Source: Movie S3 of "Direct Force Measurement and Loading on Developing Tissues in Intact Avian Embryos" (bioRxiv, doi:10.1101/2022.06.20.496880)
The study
The authors build a tissue force microscope (TiFM). A thin vertical cantilever (an atomic force microscopy probe) is inserted into a live early chicken embryo cultured outside the egg at about 37.5 °C. The probe's bending is tracked by imaging from below, so that tissue forces can be measured or a set force applied.

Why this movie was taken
It is part of the loading experiments, in which feedback keeps the cantilever deflection constant. The paper gives loads of 150-200 nN, directed anterior to posterior, on the axial tissues; the exact value for this movie is not stated. Two transgenic GFP embryos (stage HH10-12) are shown, anterior to the top: control on the left, loaded on the right. The GFP signal (grey) shows the tissue; elsewhere the paper uses its intensity as a proxy for cell density. The epoxy-modified probe tip is visible in the right embryo as a bright sphere with a dark bar in the centre. The bright spot in the left embryo is not explained. Clock in hh:mm, 00:00 to 04:59, about 1 min per frame. Scale bar 100 µm.

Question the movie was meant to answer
How, if at all, does a sustained local force affect the development of the body axis and surrounding tissue, compared with the control?

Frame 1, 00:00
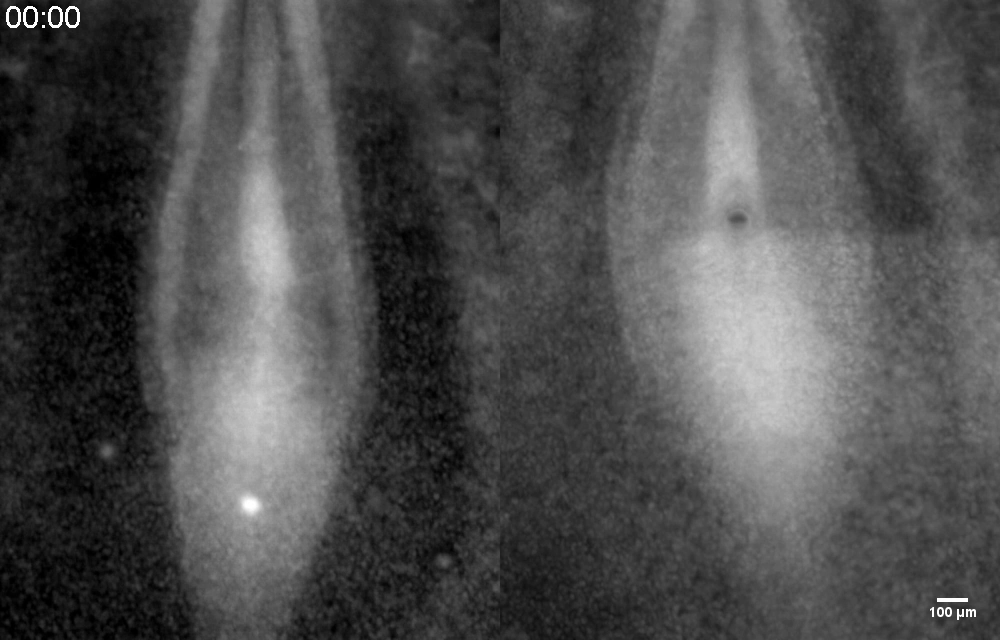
These are the posterior ends of two HH10-12 chick embryos, where the body axis is still being built. Along the midline, the notochord and overlying neural tissue run back into a broad progenitor region at the regressing node and primitive streak remnant. The paired flanking bands are probably neural folds, which diverge around neural plate that has not yet closed, with presomitic mesoderm alongside and beneath.

In chick, it is known that progenitors feed new cells into these tissues while they retreat posteriorly. Presomitic mesoderm expansion, convergence of axial tissue and neural folding together lengthen and narrow the axis. The experiment asks whether a steady posterior push on the axial tissues is resisted elastically, yields as slow flow, or changes elongation and its left-right symmetry.

At this baseline, both embryos have a GFP-dense midline and a broad posterior domain, consistent with packed or thick progenitor tissue. In the loaded embryo, the probe sits in the midline where the narrow axial band meets that domain. This embryo is already wider, so its own starting shape is the fairest reference. The straight brightness step behind the probe continues past the embryo and is probably optical, so it should not be read as cell density. No response to load can be judged yet.

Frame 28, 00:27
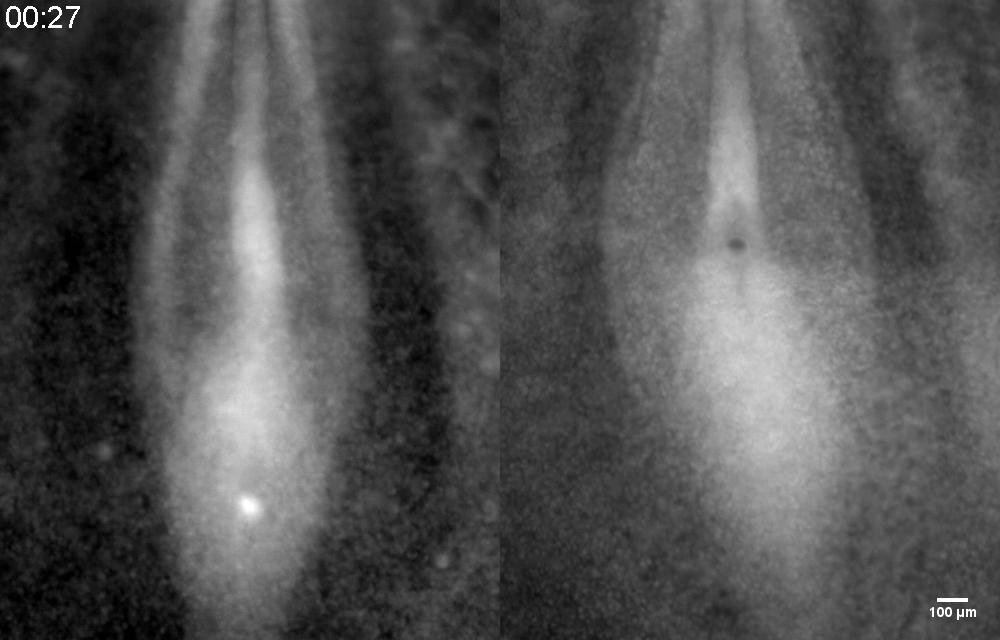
The loaded axial tissue is yielding. Under feedback the probe moves only as far as the tissue gives way, and it has advanced posteriorly by about 83 µm in 27 min, or roughly 3 µm/min. Movement was slight in the first few minutes and fairly steady after that. Continued travel without a stop fits viscous-like flow better than a purely elastic dent, probably through cells rearranging and sliding past neighbours, though the embryo's own elongation adds to it.

The axial band stays continuous and stretches anterior to the contact: its tissue 400 µm closer to the head moves back only about 45 µm. The progenitors posterior to the probe move back by about 70 µm with it, so they are displaced more than compressed. The outlines barely change, but the tissue inside them flows: mesoderm 190 µm to either side is drawn back about 40 µm, and the flanks 355 µm out about 20 µm. This graded drag means the midline is mechanically coupled to its neighbours. The brightness step moved with the probe, supporting an optical origin.

The control lengthens as well. Its progenitors retreat posteriorly from the surrounding tissue at about 1.1 µm/min, against about 2.8 µm/min for the loaded contact, and its paired bands move closer together, as expected of convergence.

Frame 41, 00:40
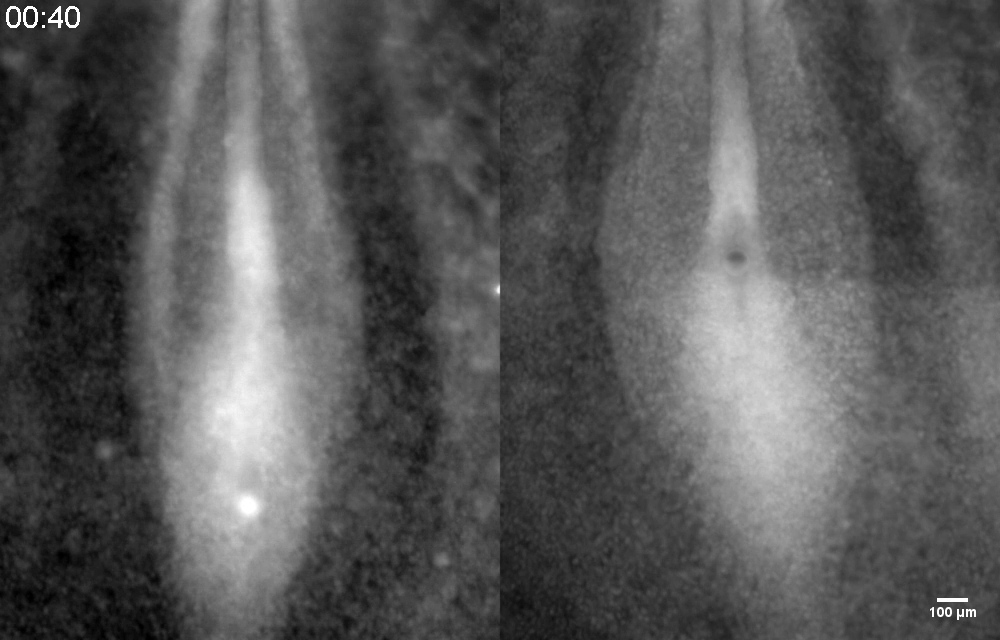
The loaded axial tissue keeps yielding at nearly the same rate. The probe advances about another 40 µm posteriorly in 13 min, roughly 3 µm/min, with no sign of slowing. If feedback holds the load steady, an elastic tissue should settle at a new length, so this sustained creep strengthens the case for viscous-like flow. Cells are probably exchanging neighbours or sliding within the midline, and active axis elongation contributes too.

The narrow axial band stays joined to the probe region and lengthens anterior to it without a visible tear. Mesoderm 190 µm to either side is carried back by about 27 µm and the flanks 355 µm out by about 21 µm, although their outlines look still. The midline therefore shears against its neighbours but also drags them along. The progenitors 200-450 µm posterior to the probe move back by about 43-45 µm, as far as the probe itself, so they show no sign of being compressed.

In the control, the progenitors again retreat from the surrounding tissue by about 1 µm/min, roughly half the rate at the loaded contact measured the same way. The posterior flank draws in slightly, consistent with convergence; the midline's sharper definition may be partly focus.

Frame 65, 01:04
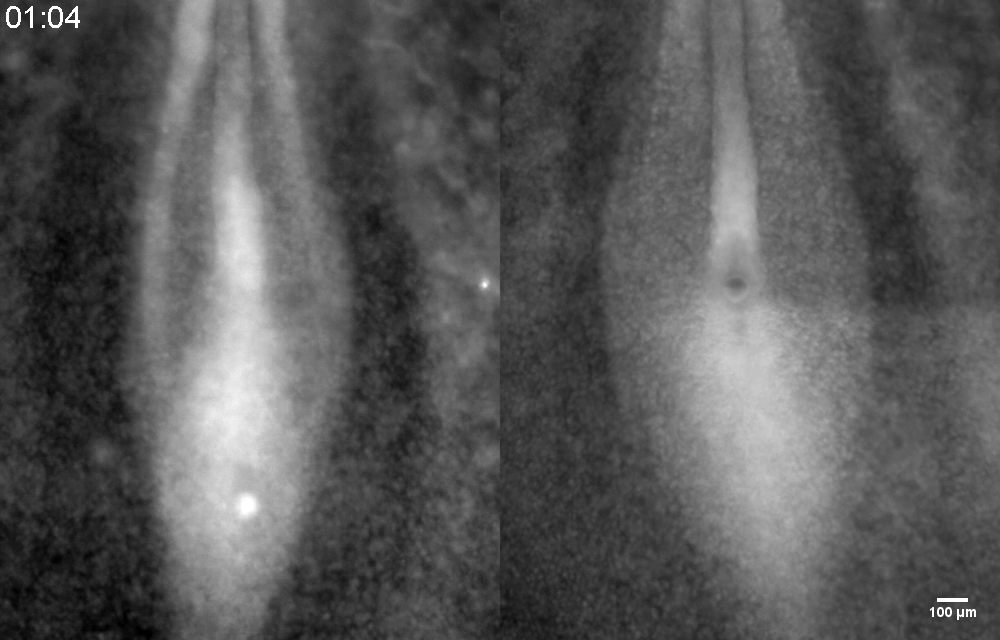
The loaded axial tissue is still flowing rather than settling. The probe moves another 85 µm or so posteriorly in 24 min, about 3.5 µm/min, bringing its total travel to just over 200 µm. There may be a slight slowing over the last few minutes, but it is too small to call a plateau. The axial band stays continuous and lengthens up to the contact, so cells there are probably rearranging or being drawn posteriorly rather than tearing. The dim halo remains confined to the contact. The lateral outlines draw in only slightly, yet mesoderm 190 µm to the side moves back by about 60 µm, the flanks by about 50 µm and tissue beyond them by about 35 µm. The surrounding tissue is carried back too, only more slowly than the probe, with the drag fading with distance; some of this shared motion could be drift of the whole embryo.

In the control, the progenitors move back only about 17 µm while tissue to either side slides headward, a relative retreat of about 1.2 µm/min, against about 2 µm/min for the loaded contact. Load therefore adds to normal elongation rather than replacing it. The control's midline and both flanks shift together to one side, which accounts for much of the apparent inward movement of one flank, but the paired bands also come closer together, so convergence is real.

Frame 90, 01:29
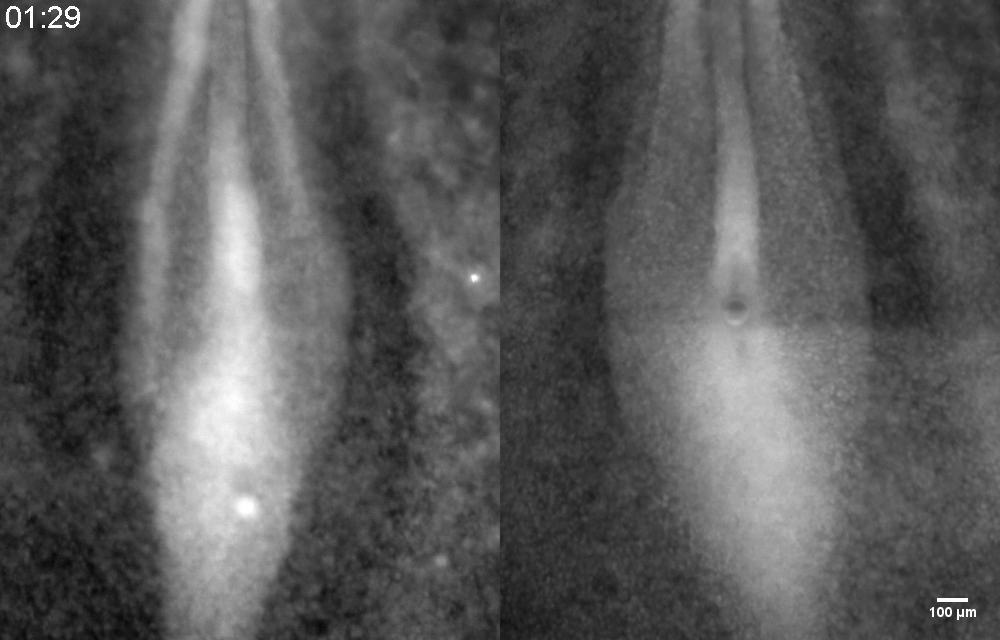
The loaded axial tissue is still creeping but begins to slow. The probe advances about 70 µm posteriorly in 25 min, bringing its total travel to about 280 µm; it holds about 3.3 µm/min until roughly 01:20, then drops to about 2 µm/min. The brightest stretch of axial band just anterior to the contact travels back too, and the band narrows slightly while staying continuous. Roughly 290 µm of band that lay anterior to the contact at the start has now stretched by about a quarter, against about 5% for a matching stretch in the control. The progenitors posterior to the probe have moved back as a block without shortening. That suggests the axis is being drawn out anterior to the contact, probably by cell rearrangement, rather than cut through or crushed posterior to it. Mesoderm and flanks follow at roughly half the probe's pace, so shear and drag act together.

In the control, the axial band and progenitors move back by about 15 µm while lateral tissue slides headward, so the axis keeps lengthening. The paired bands sit slightly closer to the midline, and a bright speck in the lateral tissue moves about 30 µm toward the axis along with its neighbours, consistent with convergence. The posterior spot does not share the tissue's sideways movement, so it is probably not embedded in the progenitors and is a poor landmark for them.

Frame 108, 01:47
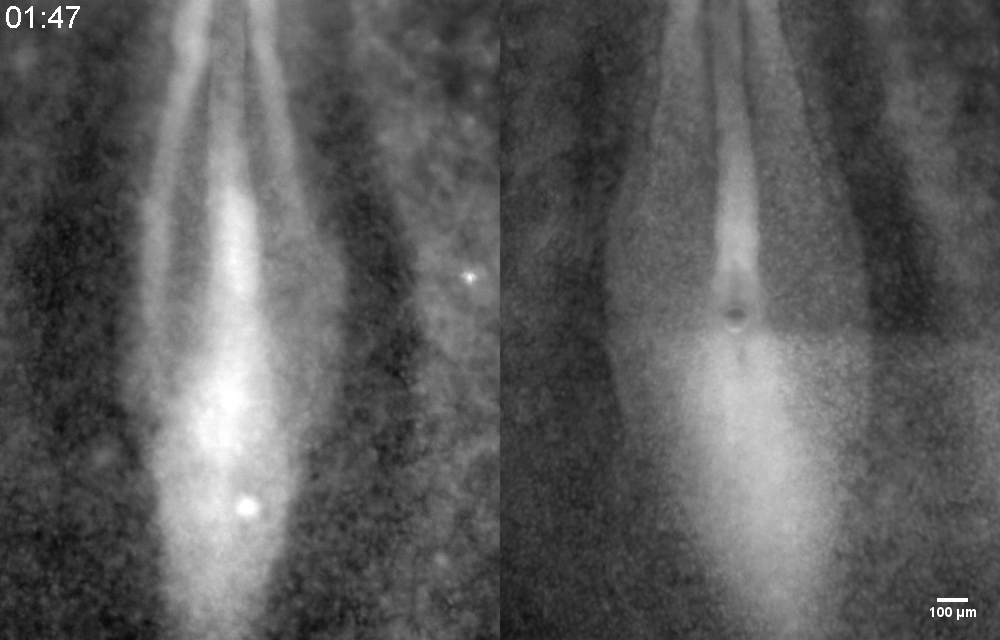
The loaded axial tissue is still yielding, but its extra motion is fading. The probe advances only about 26 µm posteriorly in 18 min, roughly 1.4 µm/min, less than half its earlier pace, bringing total travel to about 306 µm. The tissue beyond the flanks is no longer carried back, so this is also the contact's speed relative to its surroundings. If feedback holds the load constant, simple flow at fixed viscosity should not slow like this. Probably the stretched axial band and the adjacent mesoderm coupled to it now carry more of the force; a change in grip at the tip is also possible. Progenitors compacting posterior to the probe is unlikely, because they move back almost as far as the probe does.

The axial band follows by about 20 µm and stays connected to the contact through a dimmer stretch that could be thinned tissue or probe shadow. Mesoderm beside the probe moves back about 11 µm and the flanks about 7 µm.

In the control, the progenitors move back about 13 µm while lateral tissue slides headward, still about 1 µm/min of relative retreat, so the loaded axis now leads it only slightly. The paired bands draw closer and the lateral speck moves further medially, consistent with slow convergence.

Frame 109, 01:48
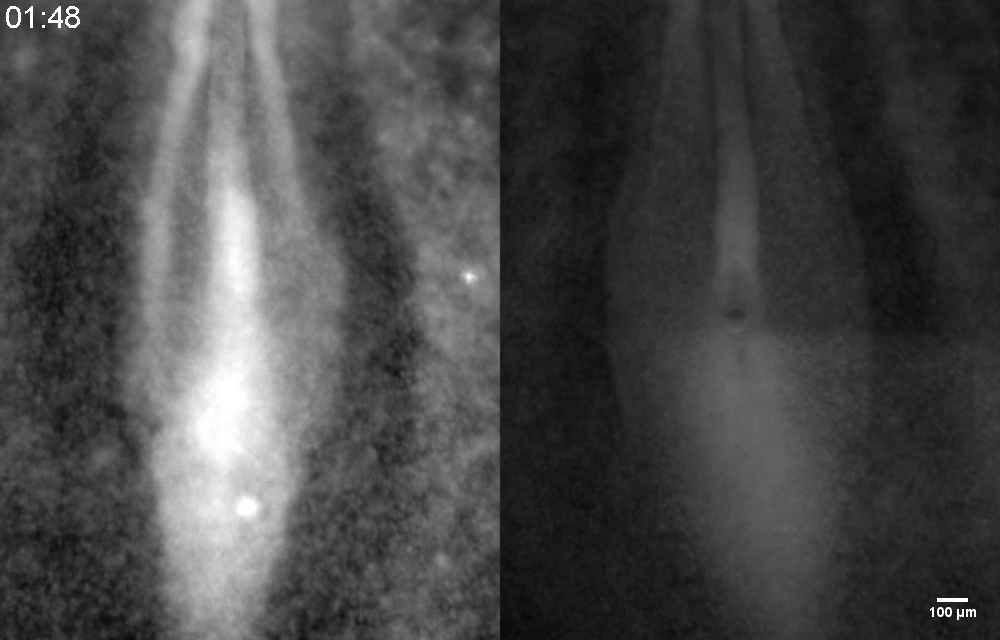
Neither embryo visibly changes shape in this minute. In the loaded embryo, the probe, axial band and flanks hold their positions. At the recent creep of about 1.4 µm/min, only 1-2 µm of travel would be expected, too little to resolve here, so this is not evidence that the axial tissue has stopped yielding.

The loaded embryo's GFP signal drops abruptly to about half, but the progenitor domain, axial band, flanks, surrounding tissue and background all dim together while their outlines stay the same. Cells could not thin out, die or lose a stable protein like GFP everywhere within a minute without the tissue changing shape, so the cause is almost certainly illumination, exposure or display scaling. GFP brightness in this frame therefore cannot be read as cell density; position and shape remain usable.

The control is unchanged, with its axial band, posterior bright spot and lateral speck all in place.

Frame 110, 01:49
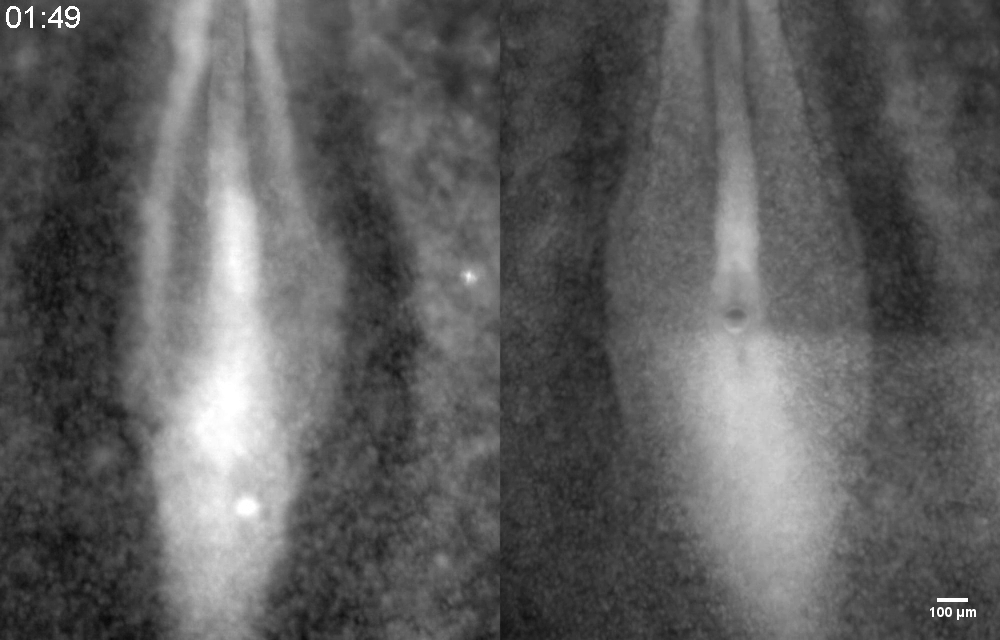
Neither embryo visibly changes shape in this minute. In the loaded embryo, the axial band still runs unbroken to the probe, and the probe and flank outlines hold their places. Continued creep at about 1.4 µm/min would move the tissue by less than a pixel, so this neither supports nor rules out a stop.

The loaded embryo's GFP signal rebounds within the minute, in the axial band, progenitor domain, flanks and background together. Cells could not make and mature that much GFP, or repack everywhere without moving, in so short a time. The dip at 01:48 was therefore a brief illumination or exposure lapse, with no sign of injury or lost cells. Only that moment need be excluded, although later density comparisons should still be checked against background.

The control's axial band, posterior bright spot and lateral speck stay in place.

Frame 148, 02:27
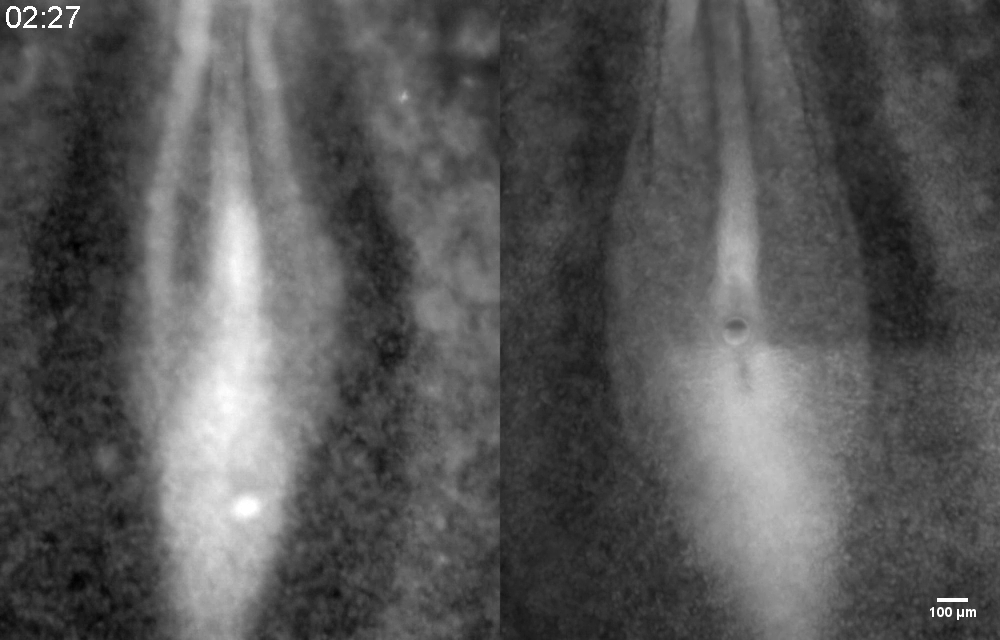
The loaded axial tissue is still yielding, but more slowly. The probe advances about 37 µm posteriorly in 38 min, just under 1 µm/min, for about 343 µm in total. The axial band and the progenitors move back by a similar distance, so tissue still moves with the tip rather than parting from it. Mesoderm beside the probe moves back about 20 µm and the flanks about 10 µm, while tissue beyond the flanks has begun to slide headward. Measured against that surrounding tissue, the contact moves at about 1.1 µm/min.

The control's progenitors retreat from their surroundings at the same rate, about 1.1 µm/min, as its paired bands keep converging. The load's added push has therefore almost gone, and what remains may largely be the embryo's own elongation. The stretched band or its mesoderm coupling may now carry the load, though a changed grip or reduced load is possible.

The anterior end of the control's brightest axial segment lies perhaps 30-55 µm further back, while axial tissue there moves only about 11-16 µm, so part of that retreat is the GFP pattern changing rather than tissue moving.

The control's lateral speck travels about 600 µm anteriorly, mostly after 02:14, far faster than the tissue around it. Until then it had drifted medially much as its neighbours did, so it has probably come loose as a cell or particle.

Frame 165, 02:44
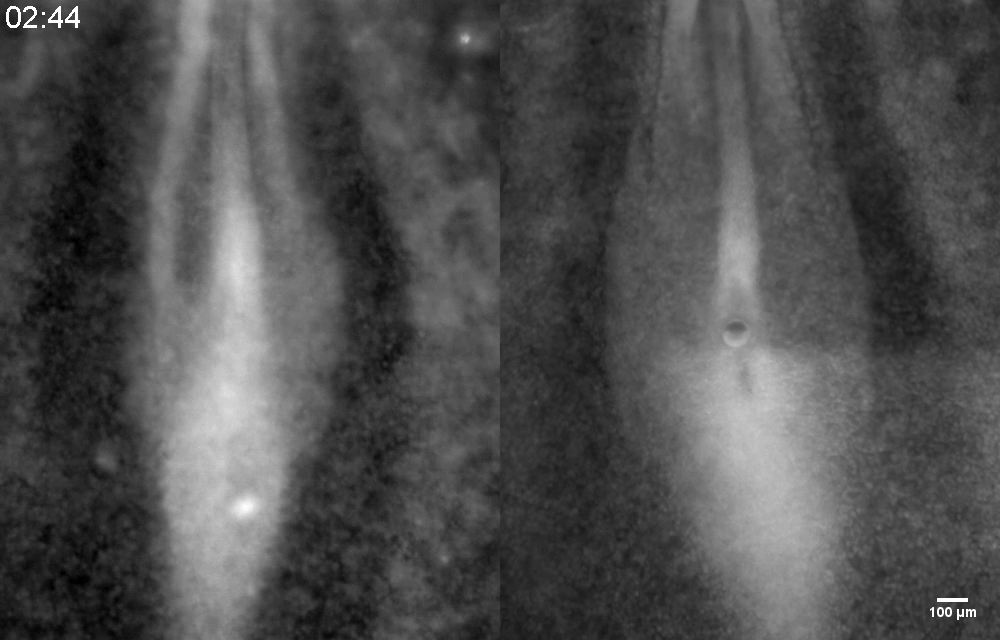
The probe has almost stopped in the field of view, advancing only about 6 µm posteriorly in 17 min, for a total near 350 µm. The loaded axial tissue has not stopped lengthening, however. Tissue beyond the flanks slides headward by about 10 µm and the progenitors move back by about 10 µm, so the contact still retreats from its surroundings at about 0.8 µm/min. Mesoderm beside the probe hardly moves relative to it, so shear there is at its weakest so far. The axial band stays continuous up to the contact. The fast, load-driven phase appears to be over and slow axis extension continues; growing resistance from the stretched band, weaker grip at the tip or reduced load could each explain this.

The control behaves similarly: tissue beside its axis slides headward by about 10-15 µm while the midline nearly keeps its place, so elongation continues slowly. Its progenitors, axial band and spot all dim within the last three minutes without changing shape, too fast for cell thinning or GFP loss, so this is probably illumination or focus. The lateral speck moves on anteriorly and outward, then nearly stops, away from the tissue around it, supporting a loose cell or particle.

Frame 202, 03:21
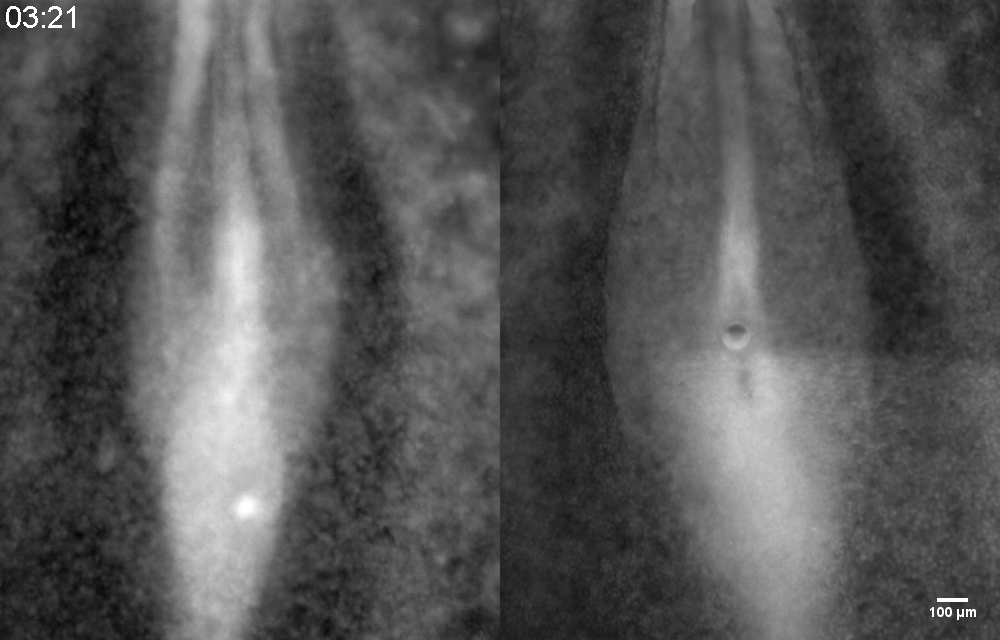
The loaded axis is still lengthening although the probe looks nearly still. The probe advances only about 8 µm posteriorly in 37 min, mostly before 03:00, but the tissue around it now slides headward: axial band 400 µm anterior to the contact by about 20 µm, adjacent mesoderm by about 12 µm and tissue beyond the flanks by about 35 µm. Progenitors posterior to the probe move back by about 10-18 µm. The contact therefore retreats from its surroundings at about 1.1 µm/min, and the band anterior to it keeps stretching without breaking. This is continuing elongation about a nearly fixed point, not mechanical balance at a fixed length. Whether the probe anchors that point or simply sits where the tissue is stationary cannot be told without the force record.

The control shows the same pattern at the same pace: its anterior axis and adjacent mesoderm move headward by about 30 µm while its progenitors move back by about 14 µm. Its paired bands draw closer, so convergence continues. Its dark gap beside one paired band becomes less distinct, which could be slow folding or focus. Its GFP signal dims further, then recovers without a matching shape change, supporting an imaging cause rather than cell loss.

